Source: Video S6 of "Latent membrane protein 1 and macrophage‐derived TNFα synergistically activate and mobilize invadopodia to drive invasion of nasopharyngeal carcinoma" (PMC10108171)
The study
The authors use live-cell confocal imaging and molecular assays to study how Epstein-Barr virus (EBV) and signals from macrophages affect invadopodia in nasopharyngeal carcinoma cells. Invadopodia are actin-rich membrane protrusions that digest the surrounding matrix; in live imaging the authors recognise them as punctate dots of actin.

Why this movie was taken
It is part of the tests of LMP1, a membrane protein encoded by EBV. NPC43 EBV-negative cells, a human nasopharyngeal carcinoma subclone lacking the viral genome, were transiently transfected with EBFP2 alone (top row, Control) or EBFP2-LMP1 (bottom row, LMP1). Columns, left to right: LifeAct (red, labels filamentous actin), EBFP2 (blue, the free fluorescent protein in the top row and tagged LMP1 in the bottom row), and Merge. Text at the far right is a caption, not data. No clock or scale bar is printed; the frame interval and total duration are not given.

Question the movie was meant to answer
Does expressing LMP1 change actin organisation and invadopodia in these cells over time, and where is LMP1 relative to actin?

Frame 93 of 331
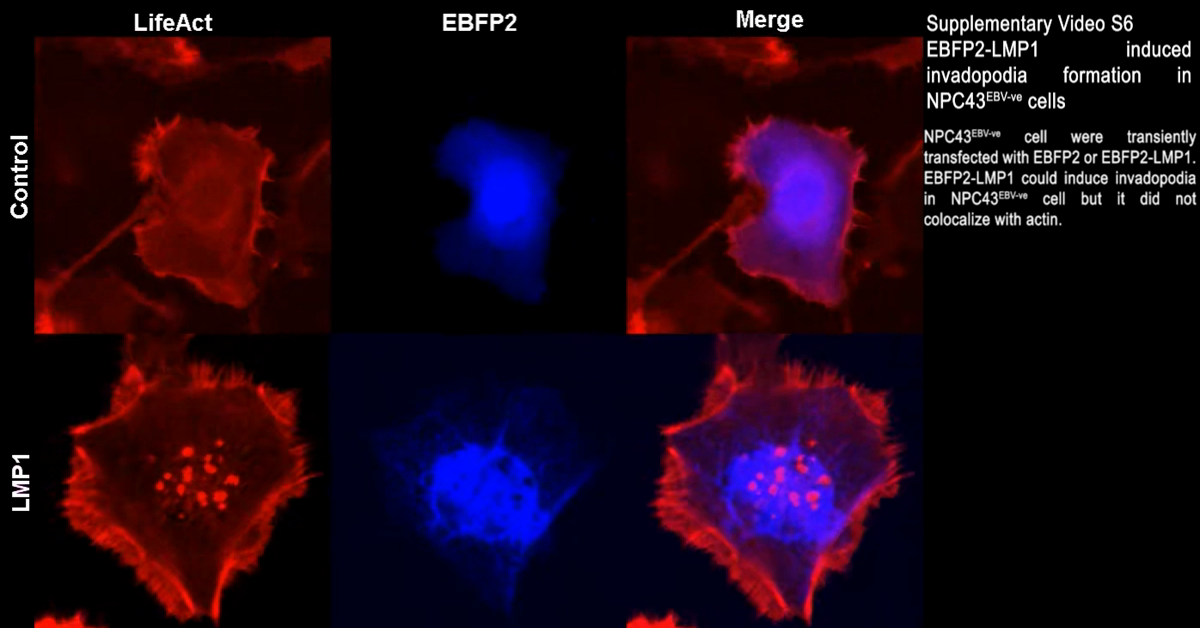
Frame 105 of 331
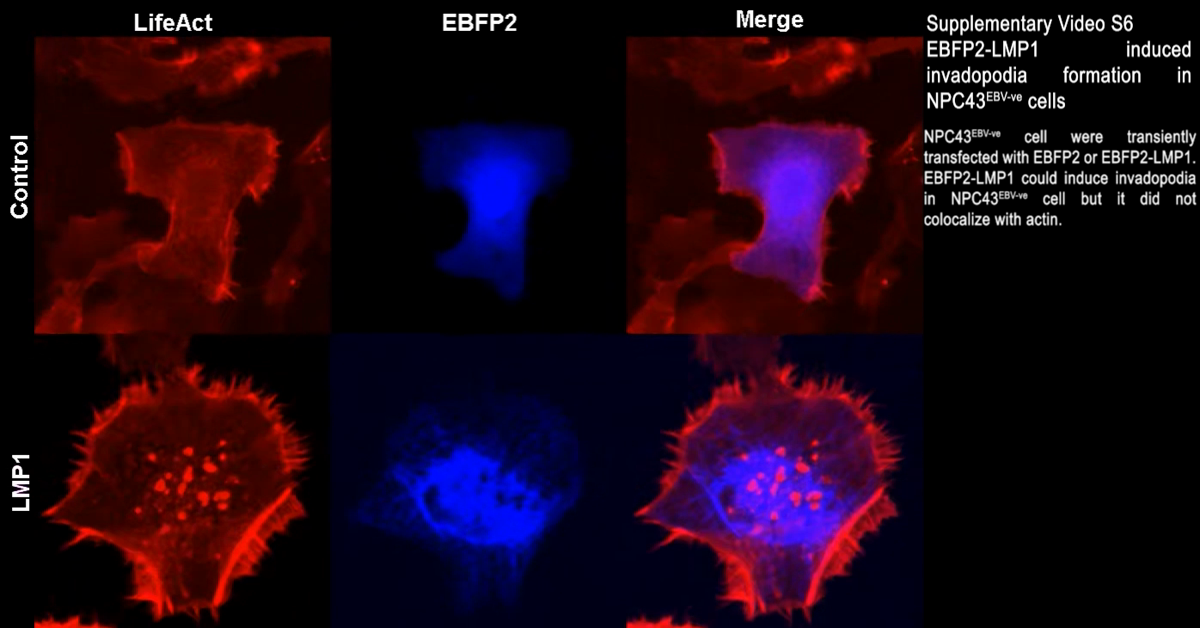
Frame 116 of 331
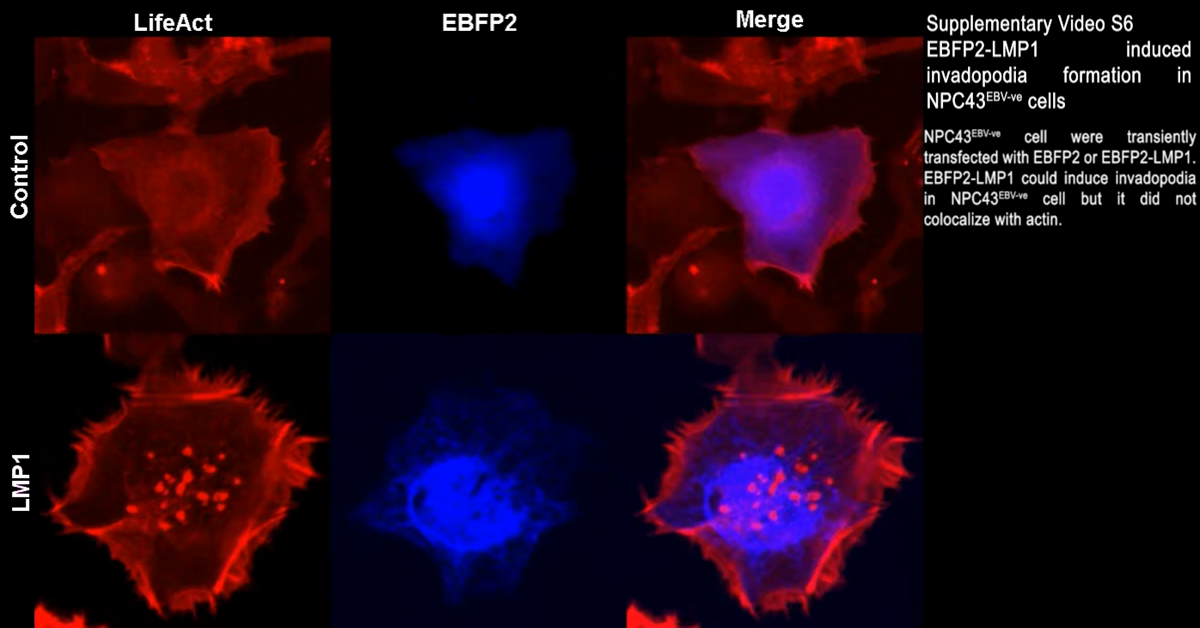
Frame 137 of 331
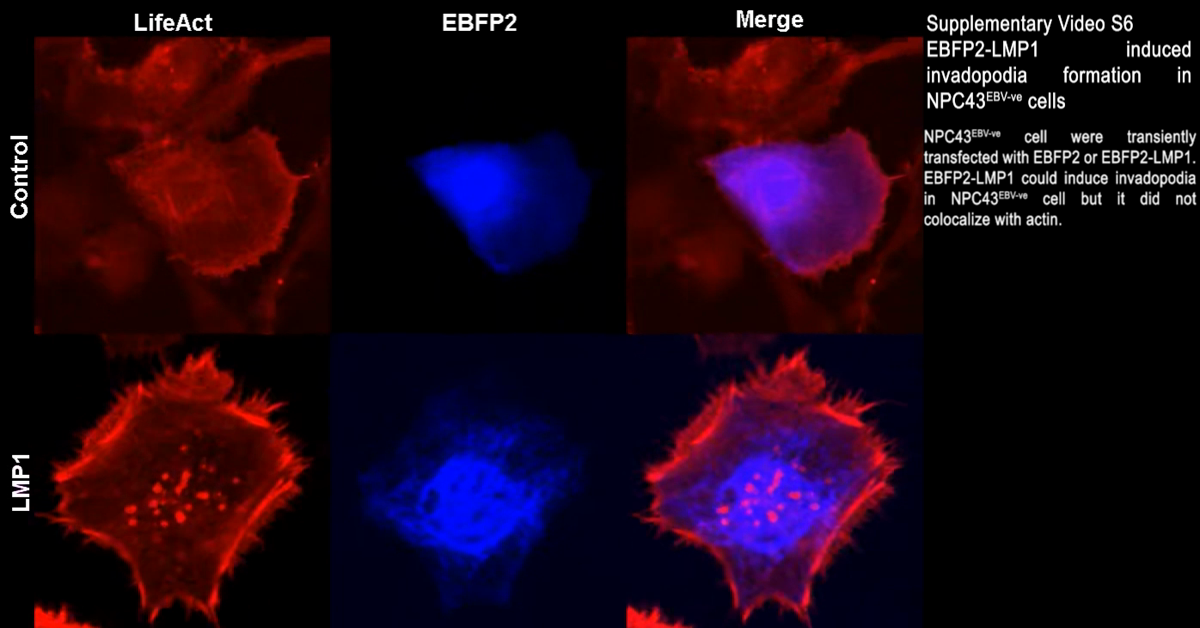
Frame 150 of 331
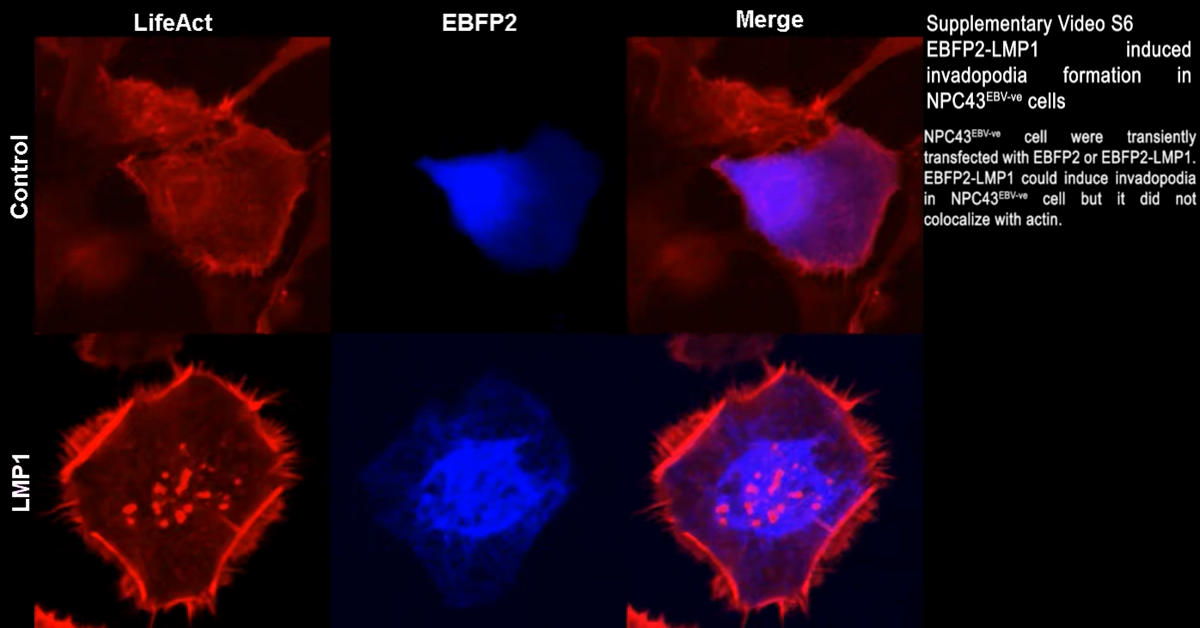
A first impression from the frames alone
The core cluster shifts toward where LMP1 membranes have already moved, by selective core turnover rather than sliding. Shown: cores are added on the lower side (about 97-116) and lost on the upper/outer side (116-187), while cores present throughout barely move. The LMP1 compartment had shifted toward the gaining side first. Earlier analysis in these notes gave a lag of roughly 5-10 distinct images (r about 0.6). Inference: something travelling with the compartment (LMP1 signalling, Golgi-derived protease or membrane delivery, or nuclear position) biases where cores are born and die over cell-scale distances. This is odd because LMP1 is locally low at each core. It would be spatial guidance without colocalisation, which the caption's 'did not colocalize' does not explain.

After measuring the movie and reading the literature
New invadopodia appear near the moving perinuclear region
In the one LMP1-expressing cell filmed, the matrix-digesting actin dots stay nearly fixed while new ones appear near wherever the LMP1-rich region around the presumed nucleus currently lies, so the group shifts by turnover rather than by sliding.

What cannot be settled comes first: this is one cell, with no nuclear or Golgi label and no perturbation, and no other movie opened can repeat the test. The cause is therefore untested.

What is seen is clear. In this LMP1-expressing carcinoma cell the invadopodial actin cores form a central cluster that changes place by adding and losing cores. Between frames 94 and 132 the cluster mean moved about 31 px down and left (slightly inflated by two peripheral dots), while the 11 cores present throughout averaged about 1 px of drift. New cores appear at the lower left as those at the right shrink and vanish. The paper's own report that LMP1-induced invadopodia do not move significantly agrees.

Is the turnover tied to the LMP1 membranes? For births, yes in this cell. The 45 isolated births lie closer to the current LMP1 mass than expected after allowing for the existing cluster; none of 67 time-shifted paths, nor mirrored or static ones, fits as well. Cell centroid fits births 10-14 log units worse. The effect is strongest in the reported window, weaker but same-signed outside it.

Several measurements go the other way. The 38 deaths are not LMP1-specific (p=0.12). Births are inside the LMP1 outline no more often than cores in general. A cruder directional test cannot separate LMP1 from cell motion, and drops to p=0.052 without the reported window. An early excursion of the compartment moved nothing. The reported delay is not significant as a correlation, and single births fit the compartment's position at or a few images after birth better than its earlier position. So "LMP1 first, cores later" is not supported birth by birth; a trailing cluster mean follows simply from long-lived cores (inference), and a common cause remains possible.

The compartment often shows a round, rim-bounded profile with reticular membrane around it. I infer nucleus plus perinuclear membranes; my rim fit was unreliable. The nearest paper I opened reports that melanoma invadopodia lie beneath and indent the nucleus, form together with the indentations, and disassemble after the nucleus moves away (PMC4377574). LMP1 would then mark the zone rather than guide it. A Cdc42-Q61L cell with cores well outside its nucleus shows that this is no general rule.

The figures and text I read do not relate core position to LMP1 or nucleus; supplementary figures were unavailable. I judge it a modest single-cell case of known invadopodium-nucleus coupling; what is left as new is the birth-site bias during spontaneous movement.

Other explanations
(a) Common cause or reverse causation (cell repolarisation moves both, or new cores anchor nucleus and membranes): about 15%. For: births fit LMP1 positions 3-6 images later slightly better. Against: in frames 132-187 the compartment moved 38 px while 11 persisting cores averaged under 2 px drift.
(b) Local LMP1 signalling or LMP1-membrane delivery guides births: about 10%. For: births follow the LMP1 outline. Against: the brightest LMP1 patch is less consistent than the outline (p 0-0.15 vs 0-0.03); untested with dead LMP1.
(c) Golgi/centrosome delivery independent of the nucleus: about 8%; not separable here.
(d) Whole-cell shape recentres the cluster: about 5% for births (fits 10-14 log units worse and adds nothing once LMP1 is in), but the directional test cannot separate cell from LMP1 and for deaths it is equally good.
(e) Focus, tracking breaks or scaling: about 2%; contrast flat with distance, LMP1-outline result holds at five tracker settings, events visible by eye. No z-stack, so focus is not fully excluded.

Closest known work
NEAREST, opened (passages): PMC4377574, melanoma and breast cancer cells. SAME: cores under the nucleus near Golgi/ER; invadopodia and nuclear indentations form essentially together; invadopodia disassemble after the nucleus translocates away; contact said to stabilise them. LEFT AS NEW: spontaneous births over hours following a moving perinuclear zone, giving relocation of the cluster by turnover; in NPC/LMP1; one cell, nucleus inferred.
Opened (passages): PMC6015082: LINC/Lis1 nucleus-centrosome linkage positions MT1-MMP stores ahead of the nucleus and is needed for invadopodia. Differs: confined 3D migration, perturbations, no cluster-turnover tracking in the passages read.
Not opened (search openings only): PMC5828207, PMC4413660, Golgi KDEL-receptor control of matrix degradation; PMC4103095, automated invadopodia dynamics, which might contain position data.

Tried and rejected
Cluster centroid from all interior dots: contaminated by edge and neighbour-cell structures; replaced by tracked round cores. Centroid cross-correlation: too few independent swings, p 0.09 and 0.49 for LMP1. Brightest-LMP1-patch predictor: setting-dependent, p 0-0.15. Outline-minus-cell vector: null, p=0.31. Rim-circle fit: false circles in several frames. LMP1-specific death: not supported, p=0.12. Greater occupancy of the outline by births than by cores in general: none, 0.91 vs 0.91. Compartment arriving before births: not supported.

